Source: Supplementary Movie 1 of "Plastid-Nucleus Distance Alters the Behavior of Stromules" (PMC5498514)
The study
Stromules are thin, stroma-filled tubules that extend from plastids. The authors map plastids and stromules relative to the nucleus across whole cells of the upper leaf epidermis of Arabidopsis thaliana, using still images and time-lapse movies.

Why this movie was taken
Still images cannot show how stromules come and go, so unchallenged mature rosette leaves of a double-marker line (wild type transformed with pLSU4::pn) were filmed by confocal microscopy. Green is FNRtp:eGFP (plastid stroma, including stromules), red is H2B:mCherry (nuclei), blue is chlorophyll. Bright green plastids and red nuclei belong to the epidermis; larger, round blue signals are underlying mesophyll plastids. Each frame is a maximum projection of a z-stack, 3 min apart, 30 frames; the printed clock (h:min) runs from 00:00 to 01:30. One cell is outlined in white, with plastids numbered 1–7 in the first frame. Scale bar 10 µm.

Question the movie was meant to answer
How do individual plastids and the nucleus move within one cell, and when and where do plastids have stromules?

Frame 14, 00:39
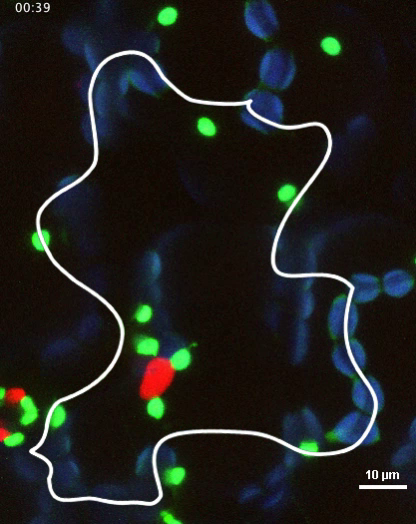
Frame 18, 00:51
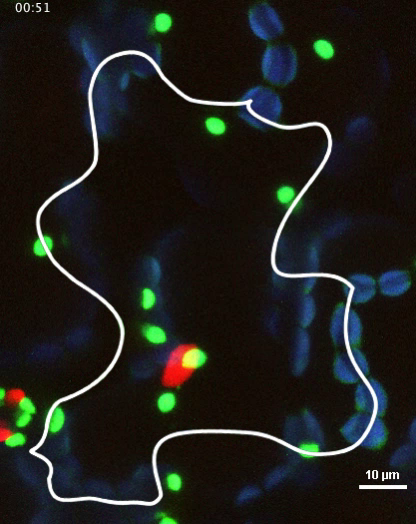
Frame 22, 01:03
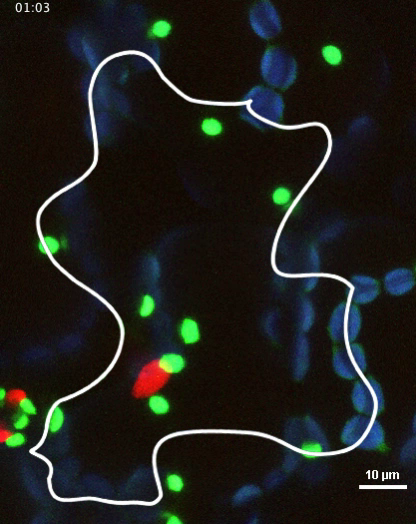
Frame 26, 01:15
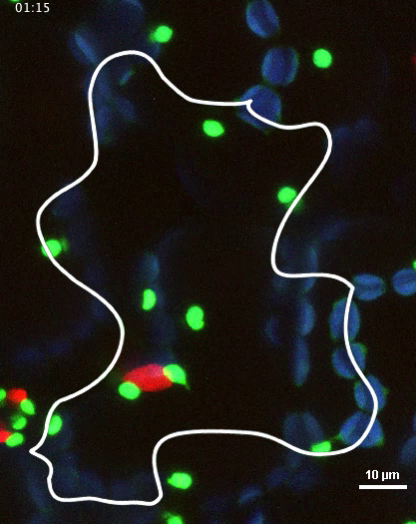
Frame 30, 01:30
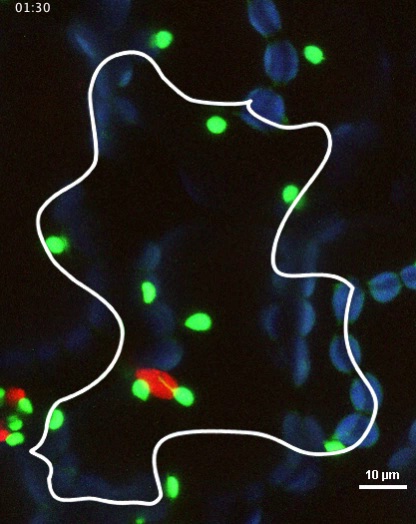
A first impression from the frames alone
A stromule crosses the nuclear face and keeps its direction while the nucleus turns. Frames: a straight, roughly 5 µm stromal tubule crosses the H2B signal at 01:24 and 01:30 with nearly unchanged direction and tip position, while the nuclear long axis tilts by about 30°. The projection cannot say whether it lies above, below or in a groove. Inference: the tip may be held by the cytoskeleton or ER near the nucleus, letting the nucleus slip past, or may sit in a nuclear groove close to the pivot. There are only two time points 6 minutes apart, so confidence is low.

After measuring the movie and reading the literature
A plastid tubule stays put while nucleus tilts
In one step at the end of the movie, a thin tubule from a plastid lies across the nucleus and stays nearly in place while the nucleus shifts and appears to turn by about 30 degrees; the cause is untested.

What is missing comes first. The finding rests on one tubule, one step and one cell, in a projection without depth, so the cause of what is seen cannot be tested here.

Plastids of leaf epidermal cells often sit around the nucleus and send out stromules. In frames 29 and 30 a clear stromule of plastid 5 lies across the nuclear signal. It is about 4 um long, its tip moves 0.5 um and its direction changes by about 5 degrees. The nucleus turns by about 30 degrees, by axis and by rigid registration, and its centre moves 1.6 um. A tip fixed to the nuclear face would lie about 1.2 um away, at every threshold tried. Blue-channel drift is negligible.

The same test finds a nucleus-fixed tip where there is one. In frames 5-8 the stromule of plastid 5 keeps its direction while the nucleus turns, but its tip goes with the nucleus, with errors of 0.05-0.43 um in 3 of 3 steps. That counts against any general claim of slipping: it was seen in 1 of the 4 main-movie steps measured. Over seven selected steps with large nuclear turns in three movies, the nuclear frame fits better in four and the lab frame in three, two of these three on poor fragments. In Video2 the tubule follows the nuclear axis over ten frames (r = 0.80).

The slip is not special to the tubule. The two plastids touching the nucleus also miss the rigid prediction, by 1.7 and 2.8 um. A tubule rooted in a slow plastid, held or simply lying in the cytoplasm, would look like this. Actin anchoring of stromule tips around nuclei is published in another species, but no actin or ER marker is present here. A groove is not shown: the red channel is uneven beside the tubule, and display colours mix. Apparent rotation from nuclear roll remains possible. So does re-formation of the stromule in the gap of 3 or 6 minutes: an outward tubule vanished between frames 28 and 29.

The source paper marks a stromule on this plastid line in frames 26-30 (Fig. 7E) and says tips are anchored near or at the nucleus. Fig. 6 and Fig. 8 concern facing and pulling, not turning. What is left as new is one step in which a tip did not follow the nucleus: a small, single case of a known behaviour.

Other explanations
1. Retraction and re-formation in the gap, about 20%. For: median stromule persistence is about 2 frames (Fig. 7A); plastid 5 lost an outward tubule and gained this one between frames 28 and 29. Against: tip within 0.5 um and direction within about 5 deg would be a coincidence.
2. Apparent rather than true rotation (roll, reshaping, z tilt), about 18%. For: projection only; plastid overlap changes. Against: rigid overlap 0.874. Not testable without z-slices.
3. Tip attached to the nuclear envelope or in a groove near the pivot, about 12%. For: tips at or near the nucleus are what the source reports and what frames 5-8 show; grooves are listed in Supplementary Table 1. Against: 1.2 um mismatch in this step. The groove test (H2B dip) is inconclusive: red is uneven beside the tubule, its minimum is off the tubule axis, and display green adds red (R/G 0.26).
Whether the tubule lies at another depth, unrelated to the nucleus, is included in the main explanation and cannot be separated from it.

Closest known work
Nearest: PMC5498514 (source, opened): same cell, tips anchored at or near the nucleus, stromules drawn out by relative movement. Left as new: one step in which the tip does not follow the turning nucleus.
PMC5815851 (opened in passages): N. benthamiana stromules anchored to actin, including actin around nuclei; one tip stayed on nucleus-associated actin for 18 min during immune response. Differs in species, stimulus and having an actin marker; no nuclear turning in the passages read.
PMC10726010 (opened in passages): local ER contacts shape stromules, other parts stay aligned. No nuclear turning in the passages read.
PMC7209948 (opened in passages): review; plastids and nuclei tethered through actin, CHUP1, KAC.
PMC4911103 (search listing only): actin and movement of chloroplasts and nuclei.

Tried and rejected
Drift and noise rejected as causes. Rigid turning of the tip with the nucleus rejected in projection for 29-30. My earlier use of frames 5-8 as a similar case is withdrawn: direction is kept there, but the tip moves with the nucleus in 3 of 3 steps. Plastids lag the turn too, so the tubule is not unique. H2B dip: inconclusive. Automatic tubule detection also picks up outline, label and short fragments, which limits Videos 2 and 3. Three searches aimed at nuclear turning or movement listed no matching case.

